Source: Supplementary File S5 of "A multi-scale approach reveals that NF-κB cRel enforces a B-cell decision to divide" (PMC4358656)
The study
The authors purify naïve B cells from mouse spleen, stimulate them in culture with CpG (a TLR9 agonist), follow single cells and their descendants by time-lapse microscopy, and compare the tracks with a computer model of NF-κB signalling, cell cycle and apoptosis.

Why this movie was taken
It is one of four tracked conditions (the others are wild type with 250 nM CpG, wild type with 10 nM CpG, and cRel-deficient with 250 nM CpG). Here wild-type cells were pretreated for 1 h with 1 ng/ml rapamycin, an mTORc1 inhibitor, then given 250 nM CpG. Single panel, phase contrast, 10× objective, in a microwell. There is no fluorescent marker: the colours are overlays from the semi-automated tracking software, and the meaning of each colour is not stated. Debris was also tracked but removed from analysis. Images were taken every minute for 6 days; the interval between movie frames is not stated, and no clock or scale bar is visible in the frames seen.

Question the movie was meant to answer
How does rapamycin affect growth, division and death of stimulated B cells, and their timing?

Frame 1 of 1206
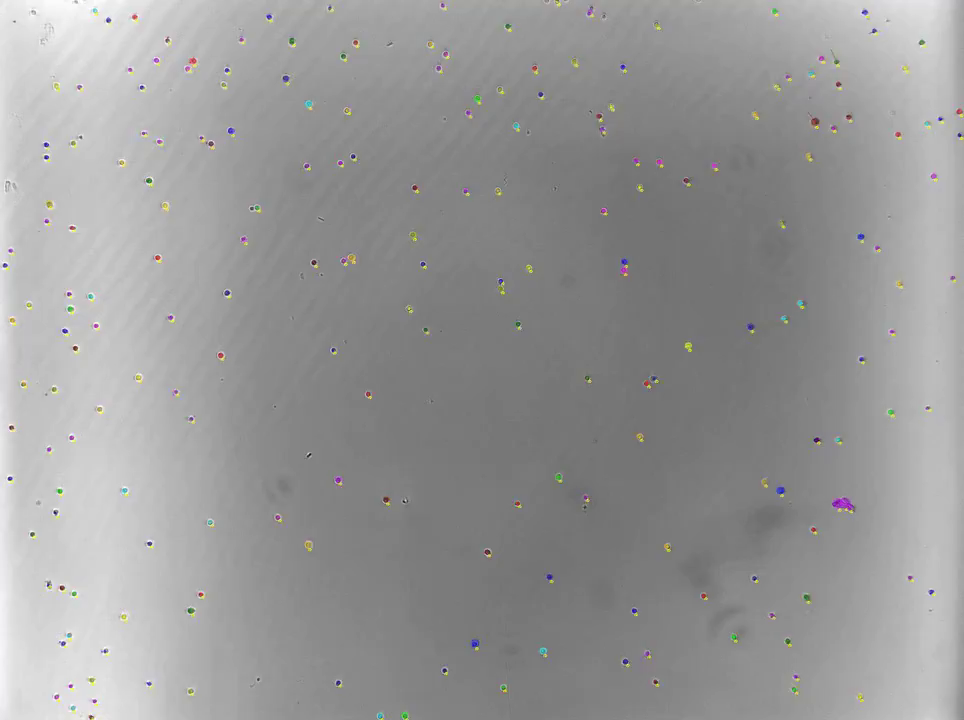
The cells here are naïve mouse splenic B cells, purified away from other cell types, so each must decide its fate largely from CpG, its own internal state and whatever its B-cell neighbours secrete. From other work, CpG reaches TLR9 in endosomes, and MyD88 signalling activates IKK and releases NF-κB dimers. RelA and cRel then induce survival genes such as Bcl-xL, and cRel also supports Myc and cell-cycle entry. A quiescent B cell normally enlarges for a day or more before its first division, and its descendants then divide faster until they stop or die. mTORC1 supports that growth by raising protein synthesis. Rapamycin, bound to FKBP12, inhibits it, so the test is whether limiting growth delays division, prevents it, or gives death more time to win.

The population now looks like resting founders: most cells are small, round, phase-haloed and scattered singly, without the clusters that proliferation would build. The few close pairs could be chance neighbours, and the slightly larger cells may reflect starting variation. The large irregular tracked mass is probably debris or an aggregate. Phase contrast cannot show whether NF-κB is already active, and one frame cannot reveal rapamycin's effect; this is the size and number baseline.

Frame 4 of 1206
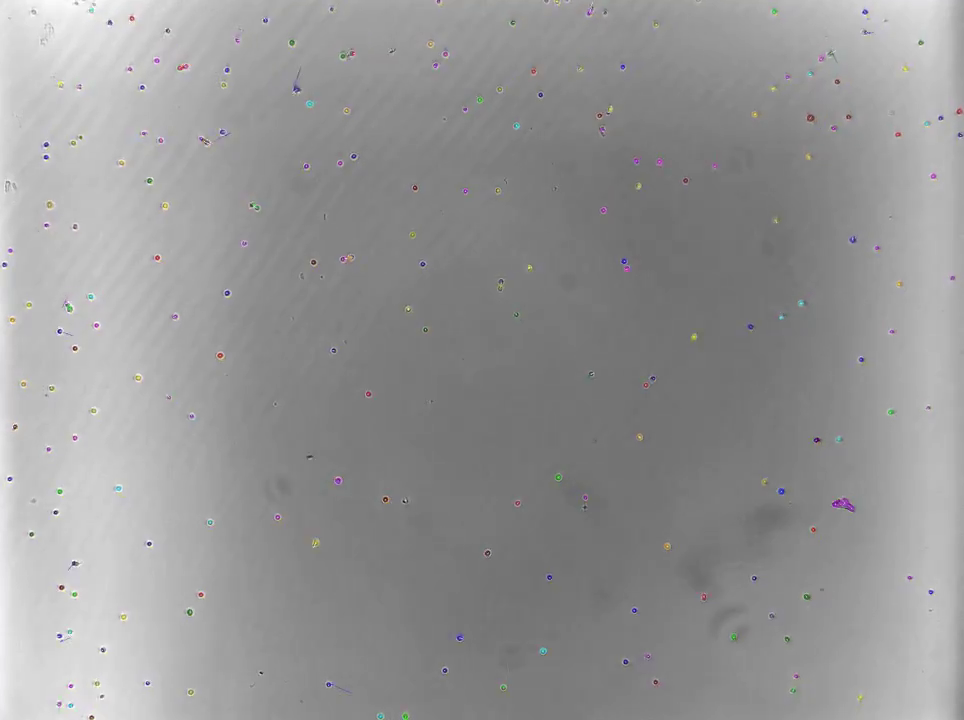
The B cells have not visibly left their resting state: they are still small, round and mostly single, with no convincing enlargement, division or wave of death. The close pairs persist as pairs, which gives no sign that they were caught dividing. The overlay outlines look tighter now, so they should not be read as cell shrinkage.

What differs is movement. Most cells hold their place, while a few shift by about a cell diameter or more beside stationary neighbours, which argues against the whole field simply drifting. Weakly attached cells may be crawling or being nudged by local currents; these frames cannot separate the two.

If the movie spans the six days evenly, only about 20 minutes have passed. From other work, that is long enough for TLR9 to begin activating IKK and NF-κB, but far too short for a quiescent B cell to build the mass needed to divide. The lack of growth therefore says nothing yet about rapamycin.

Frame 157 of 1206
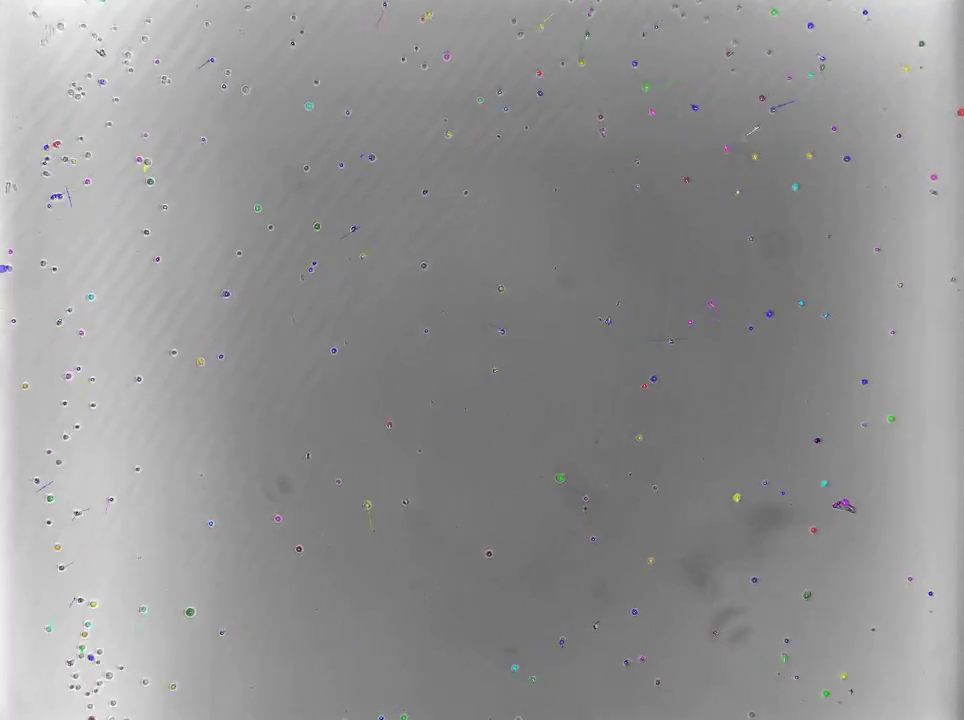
A minority of B cells now seem to be building mass, while others look smaller and the population as a whole has not begun to expand. A few cells, including one in the lower left, are clearly broader than at the start, whereas several neighbours have become small and dark. If the movie spans the six days evenly, about 19 hours have passed, when CpG-driven growth before a first division would be expected. Rapamycin at this dose therefore does not appear to block growth in every cell, though without the untreated movie I cannot say whether it slows it. The shrunken cells are probably dying, but phase contrast does not prove apoptosis.

Cells have also redistributed, thinning in the centre and gathering near the left margin. Some travel far in differing directions past stationary neighbours, so crawling is likely, perhaps with settling or currents. This gathering need not mean division. One initially touching pair separated early, supporting chance contact, while another stayed together.

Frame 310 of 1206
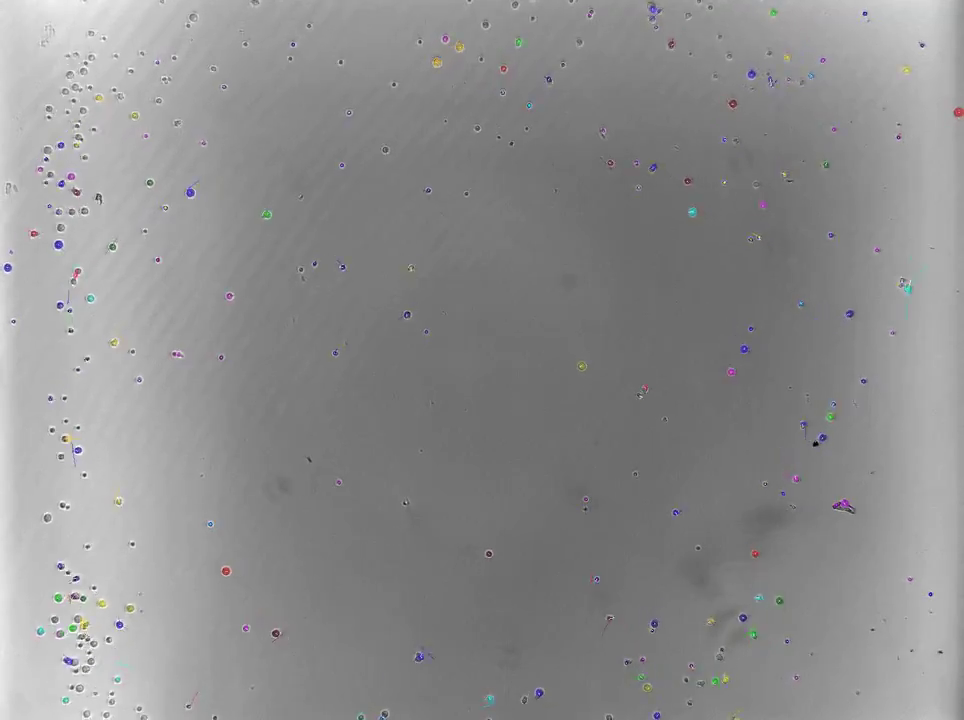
The first B cells have divided, so 1 ng/ml rapamycin does not block the whole path from growth to mitosis. The broad cell in the lower left, about 1.7 times its starting outlined area, splits at roughly 22-23 hours into two equal daughters; they stay together for about 12 hours and enlarge modestly before parting. Two more enlarged cells, in the lower part of the open field, split at roughly 34 and 35 hours (even six-day scale). In other work, estimated first division with CpG came at about 26 hours for marginal-zone and 38 hours for follicular mouse B cells (PMC12139899). The earliest divider might therefore be a marginal-zone cell, but nothing here identifies its subset, and delay by rapamycin cannot be judged from this movie alone.

The response is uneven. Enlarged cells have roughly tripled in number and most travel, while many small cells in the thinned centre, including one close pair, neither grow nor move. That contrast favours active crawling over bulk flow, though rolling along a sloped well floor remains possible. The small cells may be quiescent or already dead. The margins gain cells as the centre empties, so crowding there still mostly reflects redistribution.

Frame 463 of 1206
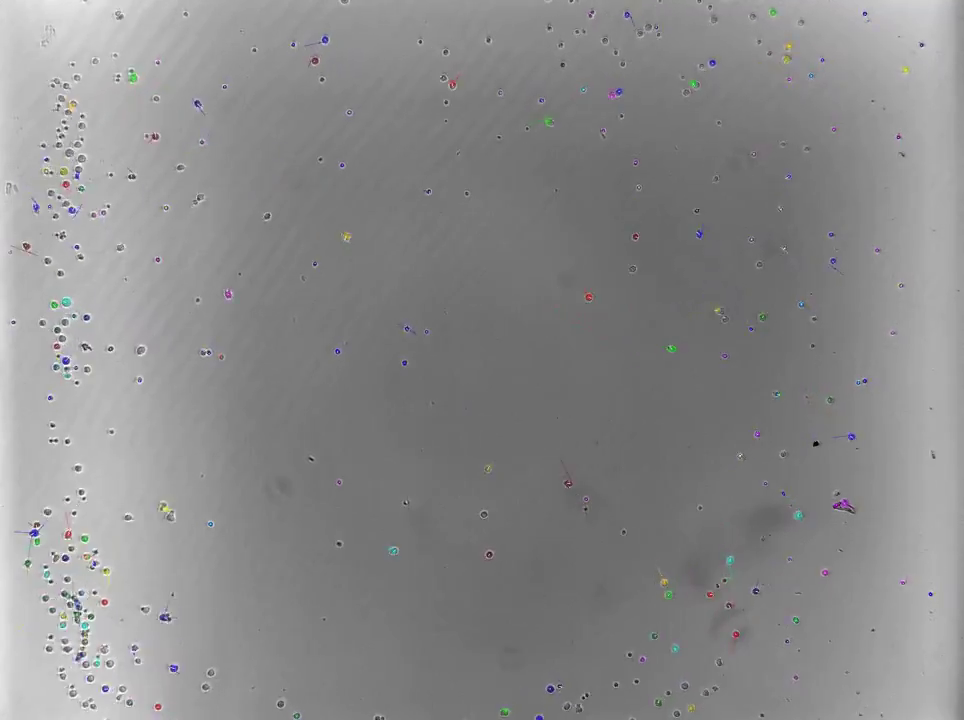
Division is now spreading among the rapamycin-treated B cells that grew. At least eight enlarged cells each split into two similar neighbours between roughly 40 and 53 hours on an even timescale. One is a large, slow-moving cell right of centre that divides at about 41 hours; its daughters travel together for several hours as they separate. Partial mTORC1 inhibition thus leaves these cells enough protein synthesis to complete a cell cycle; whether it delayed them needs the untreated movie.

Detected cells rise by about an eighth over the interval, and the lower-left group is denser while motile cells still appear in the thinned centre. Redistribution alone therefore explains the crowding less well, and division contributes. Cells entering from outside the view could also add to it.

The response remains uneven: many small cells have stayed in place without growing. One near the right edge gained a small partner, but its unchanged size suggests a neighbour that arrived and stopped rather than a daughter.

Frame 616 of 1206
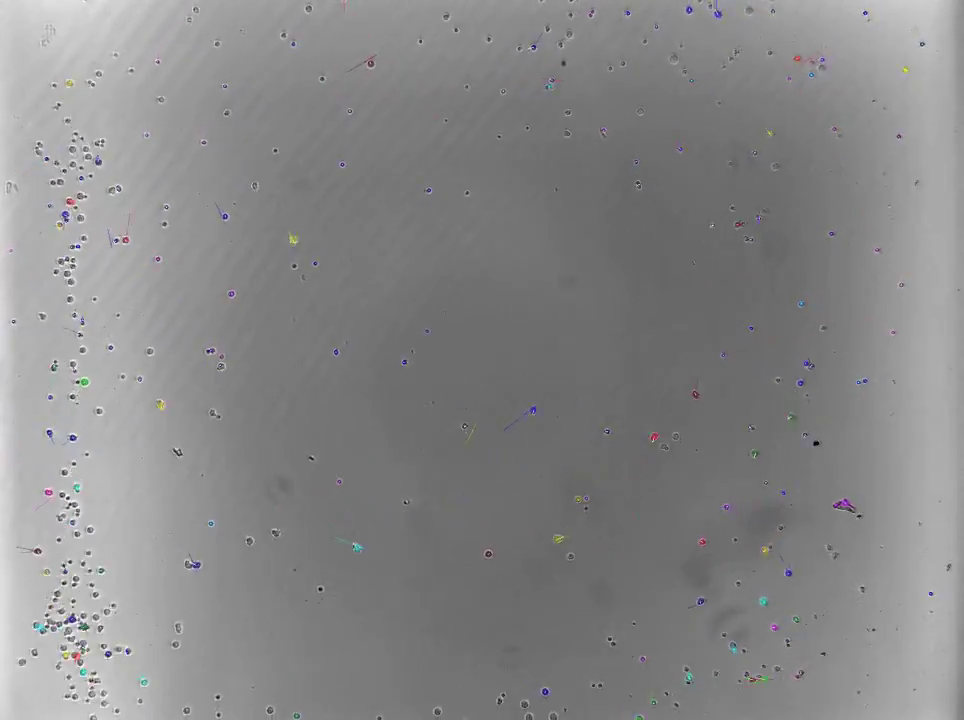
The B-cell population now holds its number instead of expanding (roughly 55 to 73 hours on an even six-day scale). Activated B cells usually divide repeatedly at this stage, but no clear division can be traced outside the crowded band, and enlarged cells become about a fifth fewer. The left-margin band becomes more even as its central gap fills, and the lower-left group stays about as crowded. Few cells may be cycling, perhaps because partial mTORC1 inhibition slows biomass accumulation, or births hidden in the band may be offset by death and cells leaving view; totals cannot separate these.

Enlarged cells remain active. Several are irregular or elongated, and one passes a small stationary cell without displacing it, favouring crawling over bulk flow. The touching pairs they form are often brief encounters, not daughters. A rigid, dark, two-barred body also leaves the band without changing its outline. It is probably debris carried by cells or currents, so displacement alone does not prove crawling.

Many small cells still have neither grown nor moved. One compact, dark cell in the lower left-centre then stays fixed for most of the interval, consistent with death, although phase contrast cannot identify apoptosis.

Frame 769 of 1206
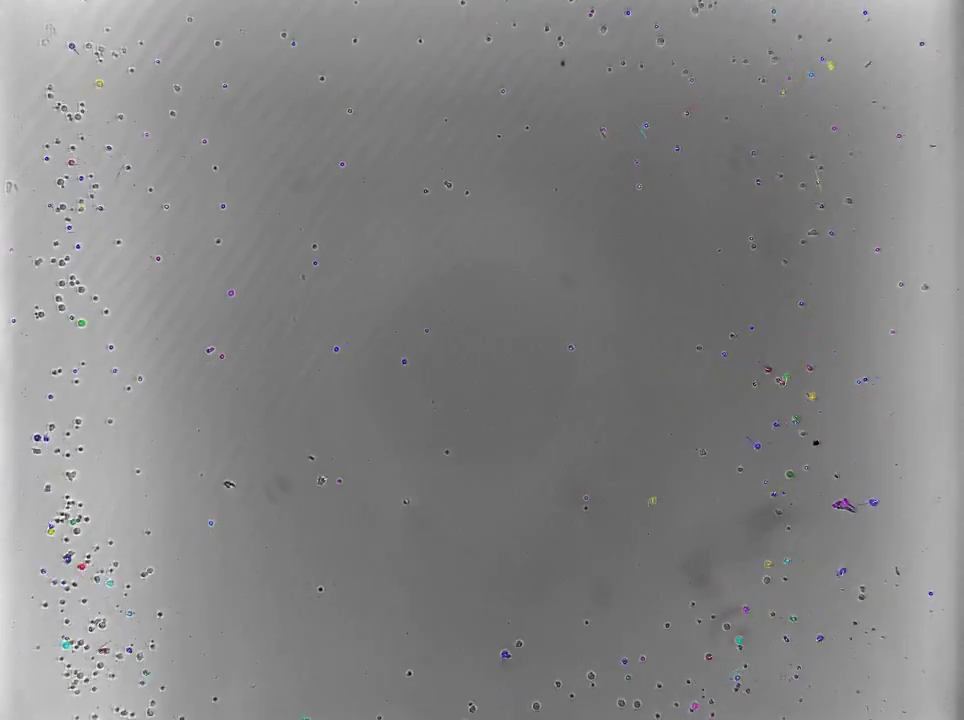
At least one enlarged B cell now dies visibly. A round cell near the upper edge of the well view becomes lobed and breaks into scattered fragments within about 40 minutes, at roughly 80 hours on an even six-day scale. Such rapid fragmentation fits apoptosis, although no marker confirms it; whether rapamycin hastened it needs the untreated movie.

Total numbers barely change between roughly 73 and 92 hours, while enlarged cells become fewer. One broad cell at the left margin remains single as it creeps along for about 18 hours, longer than the division cycles usually seen in vigorously proliferating CpG-stimulated B cells. Some cells have therefore probably stopped cycling, perhaps because partial mTORC1 inhibition limits biomass; normal exit after a few divisions would look similar. Unseen births balanced by deaths are also possible.

Motile cells become scarcer in the central region and more cells occupy the right side, again suggesting redistribution. The dark two-barred body left of centre stops travelling and then only rotates with the same outline for at least 10 hours, as debris would rather than a living cell. The small non-growers persist nearby; after almost four days many are probably dead remnants, but immobility alone cannot distinguish that from CpG-supported quiescence.

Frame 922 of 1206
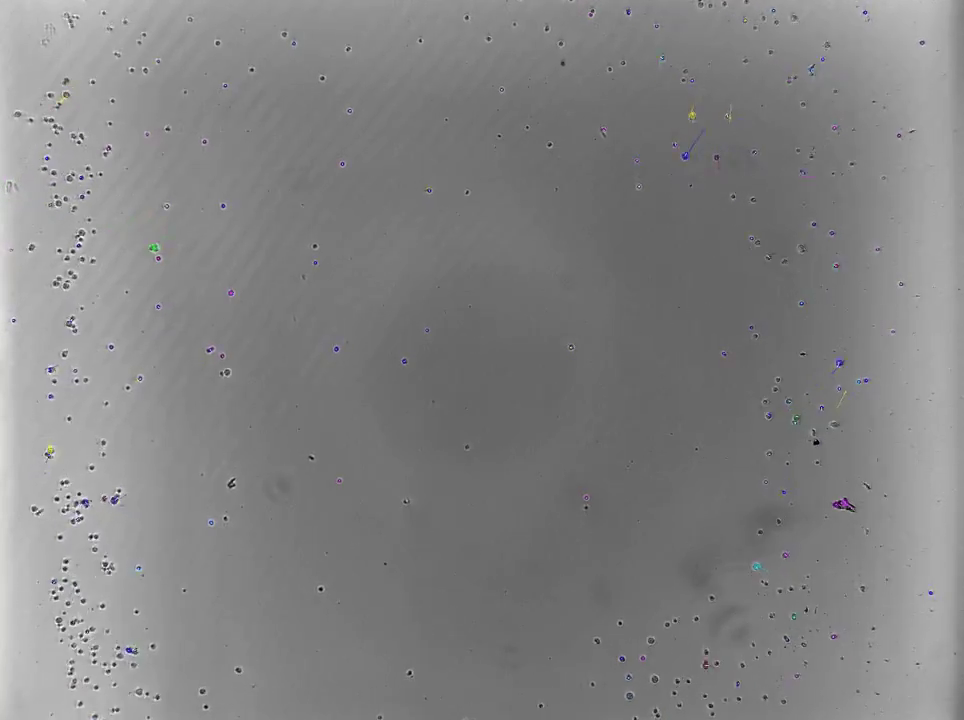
The population appears to be leaving its growth programme while its total number holds (roughly 92 to 110 hours on an even six-day scale). Enlarged cells continue to become fewer and no convincing division can be traced in the open field, so most cells have probably stopped cycling, or births hidden in the margin band are offset by deaths. Waning CpG-driven growth signals would fit; rapamycin's share needs the untreated movie.

Some activated cells still crawl. An enlarged one leaves the left-margin band, pauses beside a small stationary cell, and heads back toward the band within about two hours. A different small cell, already dark and compact while wandering nearby, then moves into that spot and stops. This cell may be dying or merely arrested, but it did not arise from the enlarged visitor, and it shows that small cells can also travel before they settle.

The dark two-barred body left of centre pivots in place with an unchanged outline, again behaving as debris. The lower right fills slightly, probably by redistribution. The small non-growers remain in place.

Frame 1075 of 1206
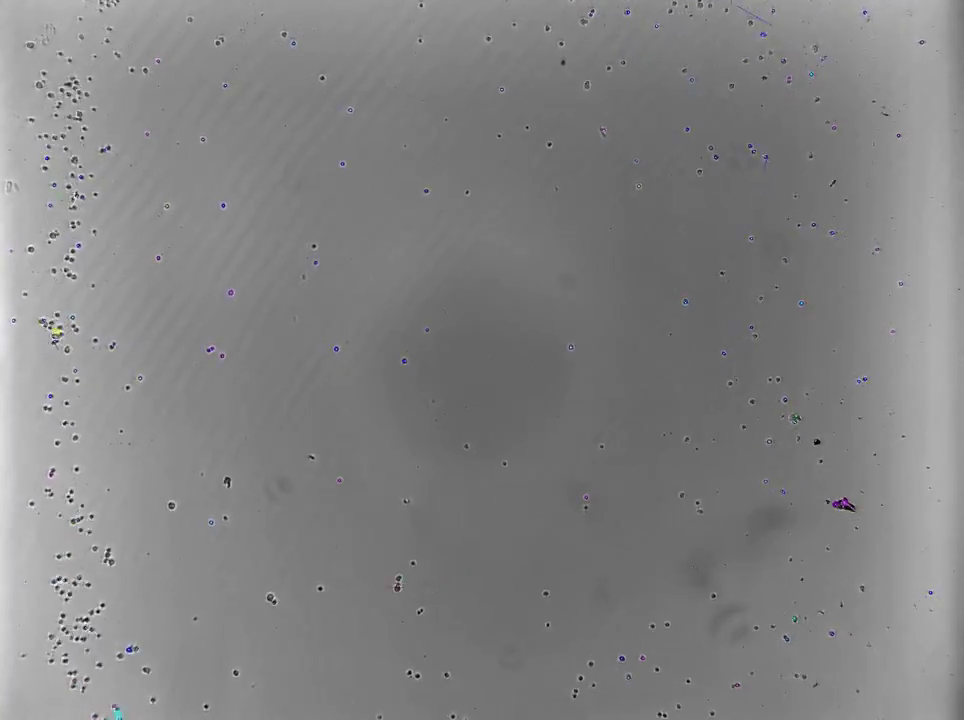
The population now looks past its expansion phase: surviving activated B cells still crawl, but births no longer outpace losses, and detected cells fall by about 5% (roughly 110 to 128 hours on an even six-day scale). The lower-right group thins to about half while only some enlarged cells appear in the lower centre; death, dispersal or departure from view could each contribute. Waning CpG-induced growth and survival signals would fit, but rapamycin's share cannot be read from this movie alone.

One enlarged cell migrates along the left margin for most of the interval, passes a small cell that never moves, and joins a cluster. That favours active crawling and shows how aggregates can form without division. In the lower centre a large cell travels with a much smaller companion attached; their unequal sizes argue against newly separated daughters.

The small dark cell that settled beside a stationary neighbour stays fixed, so its arrest is lasting, though that alone does not prove death. The dark two-barred body still only rotates. Many small non-growers remain in place.

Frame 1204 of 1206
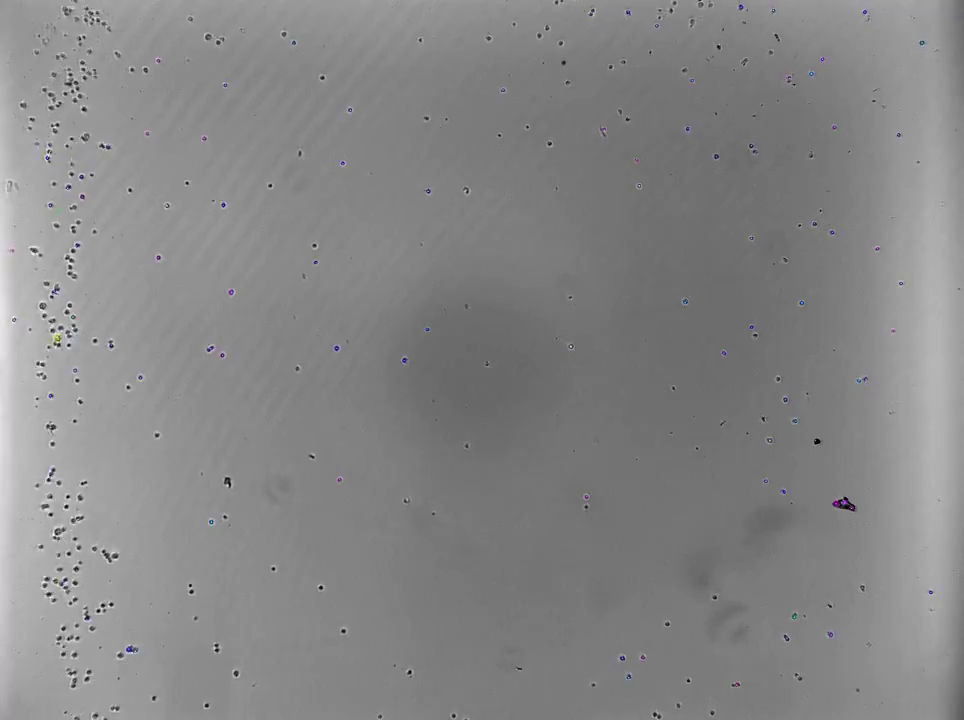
The B-cell response is winding down but has not ended: some activated cells still crawl, while the open field loses cells and the left-margin band does not clearly gain them (roughly 128 to 144 hours on an even six-day scale). One enlarged cell, with a smaller cell attached, crosses from the lower centre to that band in about five hours. A second starts farther away and arrives within about seven hours, passing a small dark cell that never moves. Several small cells drift the same way behind it, so migration is not confined to enlarged cells and some of it may be passive. Movement thus explains some of the thinning, but death and departure from view probably contribute. Survivors in the open area now look mostly small, so cells may be leaving the growth programme as CpG-driven signalling wanes.

The dark two-barred body left of centre still pivots in place, and many small non-growers have not moved. No division can be traced in this interval, so the culture ends in decline; whether rapamycin shortened its proliferative phase requires the untreated tracks.

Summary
CpG acts through TLR9 and, from other work, activates NF-κB to support survival and cell-cycle entry, while mTORC1 supplies the protein synthesis needed for growth. Times assume the movie spans six days evenly. At the start, the B cells were small, round and mostly single. By about 19 hours (frame 157) a minority had enlarged. The first clear division came at about 22-23 hours (frames 187-190), two more followed by 35 hours (frames 280-295), and at least eight came between 40 and 53 hours (frames 337-442).

Detected cells rose about 1.5-fold from the start to about 92 hours (frame 769), with most of the gain along the left margin. Division contributed, alongside migration and entry from outside the view, since numbers had already risen slightly before the first division. Enlarged cells were commonest between about 37 and 55 hours, then steadily fewer, and no clear division could be traced after about 53 hours outside the crowded band. One enlarged cell fragmented at about 80 hours (frames 667-673), as in apoptosis. Numbers held to 110 hours (frame 922), then fell by roughly a tenth by 144 hours (frame 1204) as the lower-right group thinned. Some cells still moved, so the response had waned but not ended.

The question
The movie answers it partly. Wild-type cells given 1 ng/ml rapamycin can still grow and divide after CpG, with traceable divisions at about 22-53 hours. In other work, estimated first division with CpG was about 26 hours for marginal-zone and 38 hours for follicular B cells (PMC12139899), so no large delay is obvious, but that is a different experiment. Many founders do not visibly grow, and expansion is modest. Death is certain in only one traced cell; later thinning suggests more.

The movie cannot show how rapamycin changed these outcomes. Slower growth, delayed division and earlier death all need comparison with the 250 nM CpG movie without rapamycin. Counted the same way, the three companion movies rise about 1.2-, 1.7- and 1.7-fold, but they carry no condition label I could read, so this cannot rank rapamycin. Division hidden in the crowded band, and death times, need lineage tracks.

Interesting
First, B cells leave the centre and accumulate along the left margin, and for a time at the lower right (frames 1, 157, 616, 922). The redistribution is clear, but its cause is not: crawling, attraction to other cells, or a sloped well floor could each explain it. A rigid body that looks like debris was also carried out of the margin band, so some transport is passive. Fixed cells in the same wells would test passive settling; blocking actin or chemokine receptors would test active migration.

Second, growth and motility seem linked, but not strictly. Between frames 310 and 616 about nine in ten enlarged cells shifted over three hours, against about half of the small ones. Activation may switch on both programmes, with motility less sensitive to partial mTORC1 inhibition. I am moderately confident. Plotting speed against size for each track, across rapamycin doses, would test this.

Third, many small non-growers keep their positions for days: about 30% of the small objects in the open field at frame 4 are still in place at frame 1204. They could be surviving quiescent cells or persistent dead remnants, and I cannot tell which. A viability dye with annexin V, or late restimulation, would separate these; a live fraction would suggest that survival was uncoupled from growth.

